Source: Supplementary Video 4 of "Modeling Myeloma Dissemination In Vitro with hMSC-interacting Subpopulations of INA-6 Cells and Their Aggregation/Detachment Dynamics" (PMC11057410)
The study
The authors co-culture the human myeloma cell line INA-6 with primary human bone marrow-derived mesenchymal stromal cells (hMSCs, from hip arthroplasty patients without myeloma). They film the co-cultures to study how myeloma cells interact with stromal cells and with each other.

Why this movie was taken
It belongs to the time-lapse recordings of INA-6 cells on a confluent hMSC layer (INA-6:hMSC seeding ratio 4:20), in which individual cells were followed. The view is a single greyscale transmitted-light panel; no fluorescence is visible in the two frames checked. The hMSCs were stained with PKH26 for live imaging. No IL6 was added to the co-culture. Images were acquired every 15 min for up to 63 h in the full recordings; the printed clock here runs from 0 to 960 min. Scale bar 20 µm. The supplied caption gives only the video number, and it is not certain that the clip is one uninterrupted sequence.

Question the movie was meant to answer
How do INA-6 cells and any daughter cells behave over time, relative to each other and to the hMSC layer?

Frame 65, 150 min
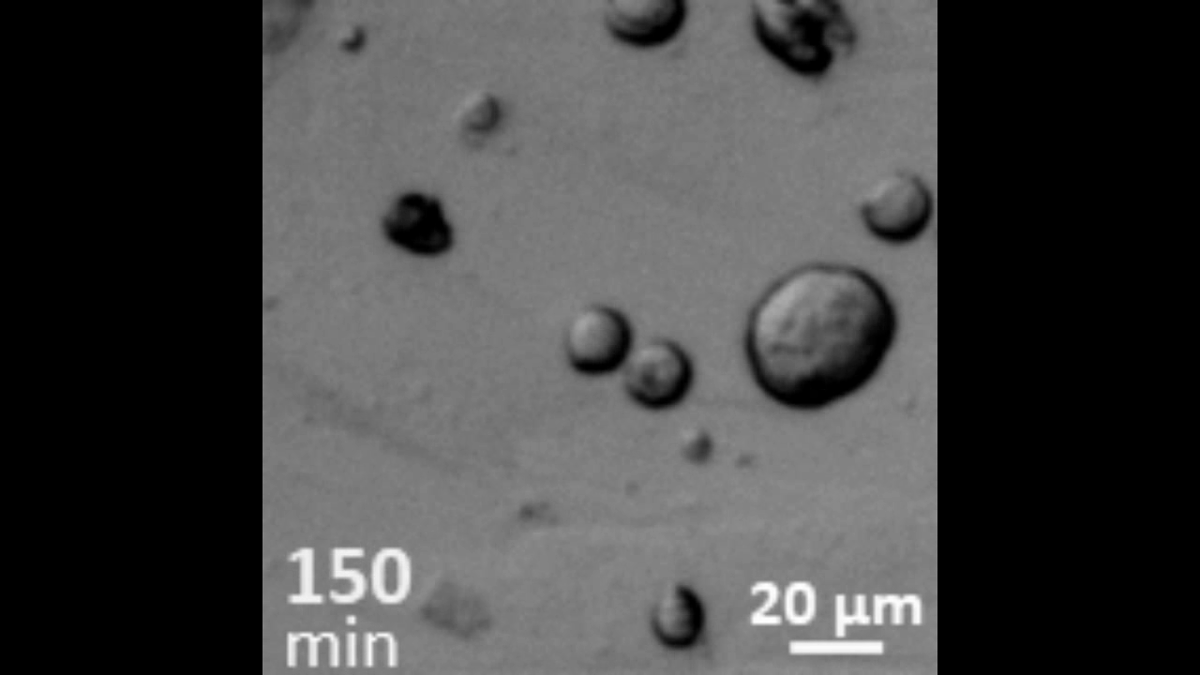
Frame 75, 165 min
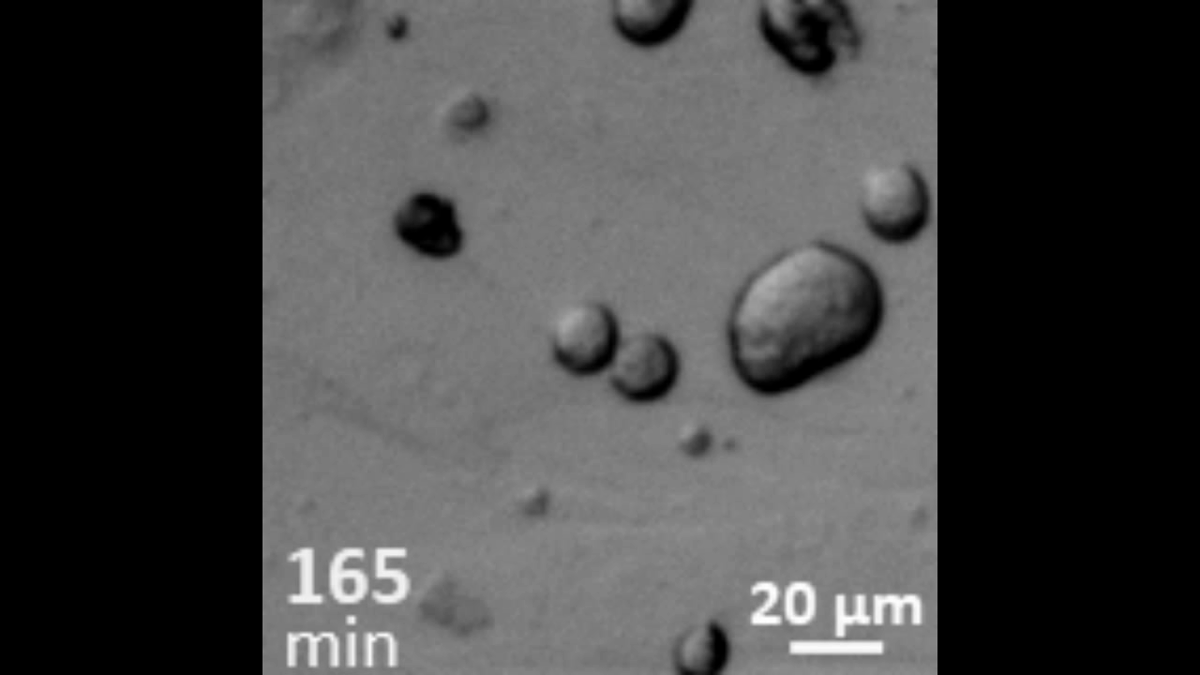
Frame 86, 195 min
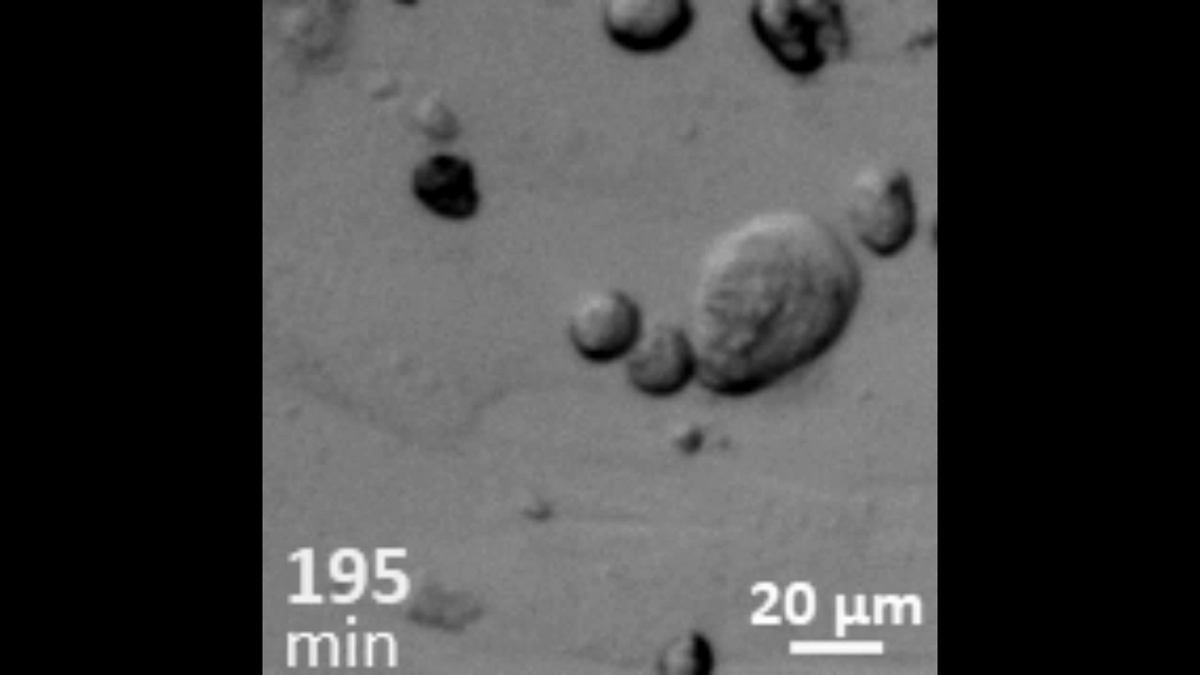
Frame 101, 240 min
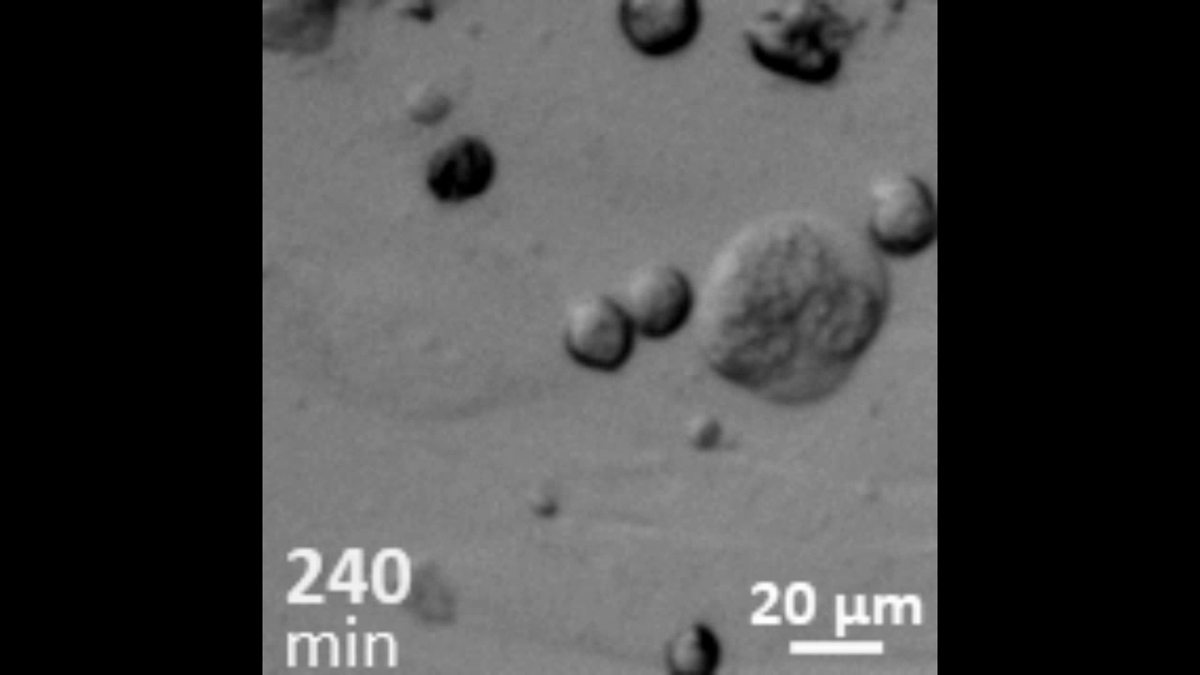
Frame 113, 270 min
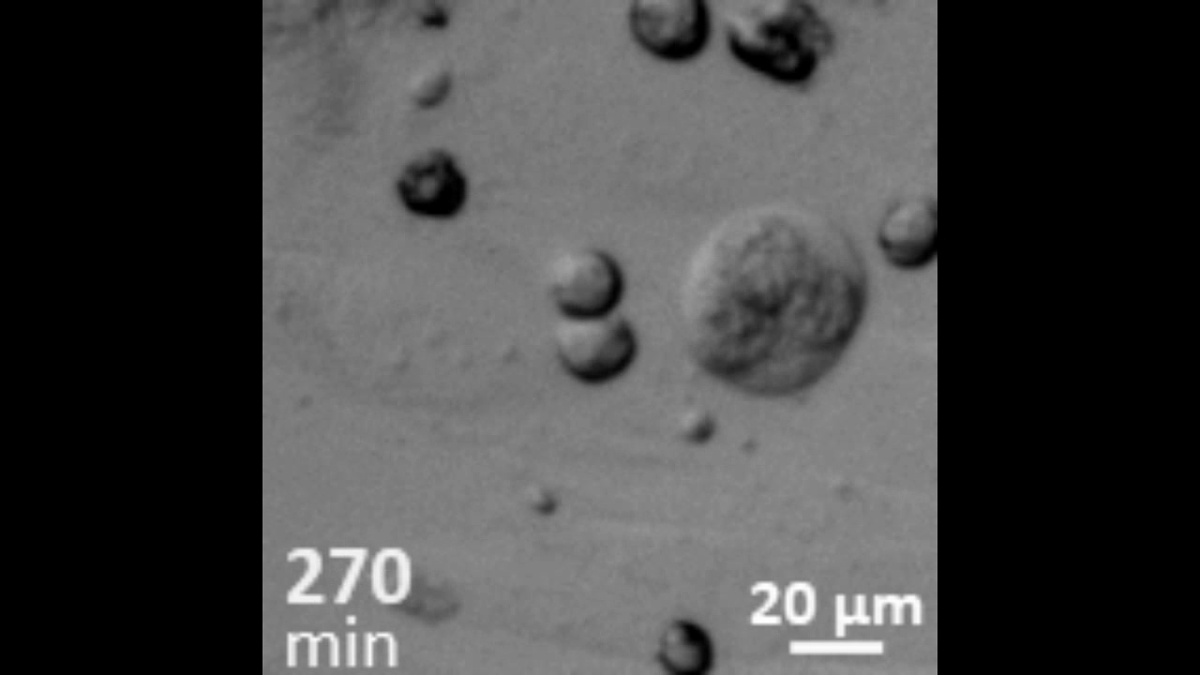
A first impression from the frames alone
One sister stays at one spot while the other travels around it: daughters of one division seem to differ in stromal grip. Seen: from about 135 to 345 min one sister stays within roughly 5 µm of one place, while the other occupies nearly every side of it in turn; later one cell lies over the other. The two remain in contact. Inference: one daughter kept the hold on the hMSC layer, while the other was held only by its sister. Division would then produce an unattached myeloma cell without any adhesion signal having to be switched off, which could be a first step in release. The alternative is that both are weakly attached and chance displacement moved only one. Identities are joined across 15 min gaps by the shortest path and are unsafe after about 450 min.

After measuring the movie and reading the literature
One daughter stays put, its sister rolls around
In the one pair followed here, after a myeloma cell divides on a layer of bone marrow stromal cells one daughter stays near one place while the other moves around it for at least four hours; this is real, but it is what the movie was published to show.

What cannot be tested comes first: no image shows which cell touches the stroma, this pair was not washed, and the view is from above. A difference in grip is therefore inferred from stillness, here and in the paper's scoring.

A myeloma cell on the stromal layer divides between 75 and 90 min. The record is continuous: 65 images, one per 15 min. I tracked this one pair by automatic circle detection. While identities are safe (105-360 min, where a swap costs more movement in every step), one daughter travelled 46 µm near one place and its sister 117 µm around it. By the paper's half-radius criterion the mover alone moved in 7 of 17 steps, the stayer alone in 1, both in 3, neither in 6. To 465 min the counts are 13, 1, 4 and 6 of 24. Correcting drift barely alters this. A looser 3 µm threshold weakens it to 8 versus 4, or 9 versus 1 after drift correction. The sisters stay about one cell diameter apart, and one later lies partly over the other. From 525 min both are equally still (56 and 49 µm in 29 steps), but identities cannot be carried safely through 450-525 min.

The comparison movie behaves as it should: in Supplementary Video 3 the sisters move alike (83 and 74 µm; one-sided steps 3 versus 5). Supplementary Video 2 shows a sister passing over and around its neighbour, by eye only.

The best explanation is that one daughter keeps the stromal hold while the other is held mainly by its sister until it settles. Chance movement of two weakly held cells, or active crawling, remain possible. The first reader's additions, that no adhesion signal need change and that this begins release, are untested; this pair never separates.

The result is not new. The paper cites this movie for it: about half of 65 divisions in each of three recordings gave one adhering and one non-adhering daughter, which rolled for a median 2.5 h. Its V-well test after mitotic arrest raised the detachable fraction, while the fall in the adhering fraction was only P = 0.051. Figure 2 shows detachment mostly from other myeloma cells, and Figure 7 builds the dissemination model. The nearest other paper opened reports unequal daughter attachment linked to spindle tilt in other cells. What is left as new is one per-sister track.

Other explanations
(1) Both weakly attached, chance moved one: about 0.12. A free pair should move symmetrically or swap roles; 7 versus 1 steps argues against, but steps are correlated and N = 1, so no p-value is claimed.
(2) Both grip the layer and one crawls actively around its sister: about 0.10. Overlying positions at 375-465 min fit rolling better; not excluded.
(3) Identity or sampling artefact: about 0.03 for 105-360 min (a swap costs more in every step); open for 450-525 min.
(4) Pushing by the swelling, then collapsing, neighbour or by medium currents: may supply force for some steps (near contact about 195-240 min), but does not explain why mainly one sister yields. Compatible with the main reading; untested.

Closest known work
PMC11057410 (source, opened): same event, same movie, same interpretation, with counts, durations and adhesion assays. It scores mobility by eye; left as new here is only a per-sister track of one pair.
PMC4949487 (opened in passages): in HeLa and MDCK cells adhesion affects spindle tilt, and in HeLa on high fibronectin the two daughters attach unequally in anaphase. A possible cause, in other cells and without rolling.
PMC5886756 and PMC3389017 (abstracts only): fly germline divisions with one daughter kept in the niche.

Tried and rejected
Splicing or skipped times: rejected. Drift: correction leaves the result. Seed bias: a track from eye-read seeds and frame-to-frame detection agree. Detector bias: symmetric in SV3 and late SV4. Threshold choice: holds at 3.9 and 5 µm, weaker at 3 µm raw. Bridging identities 465-525 min: attempted by eye, unresolved. SV2 tracking: not done; by eye only. Four literature searches returned no other myeloma report of this.

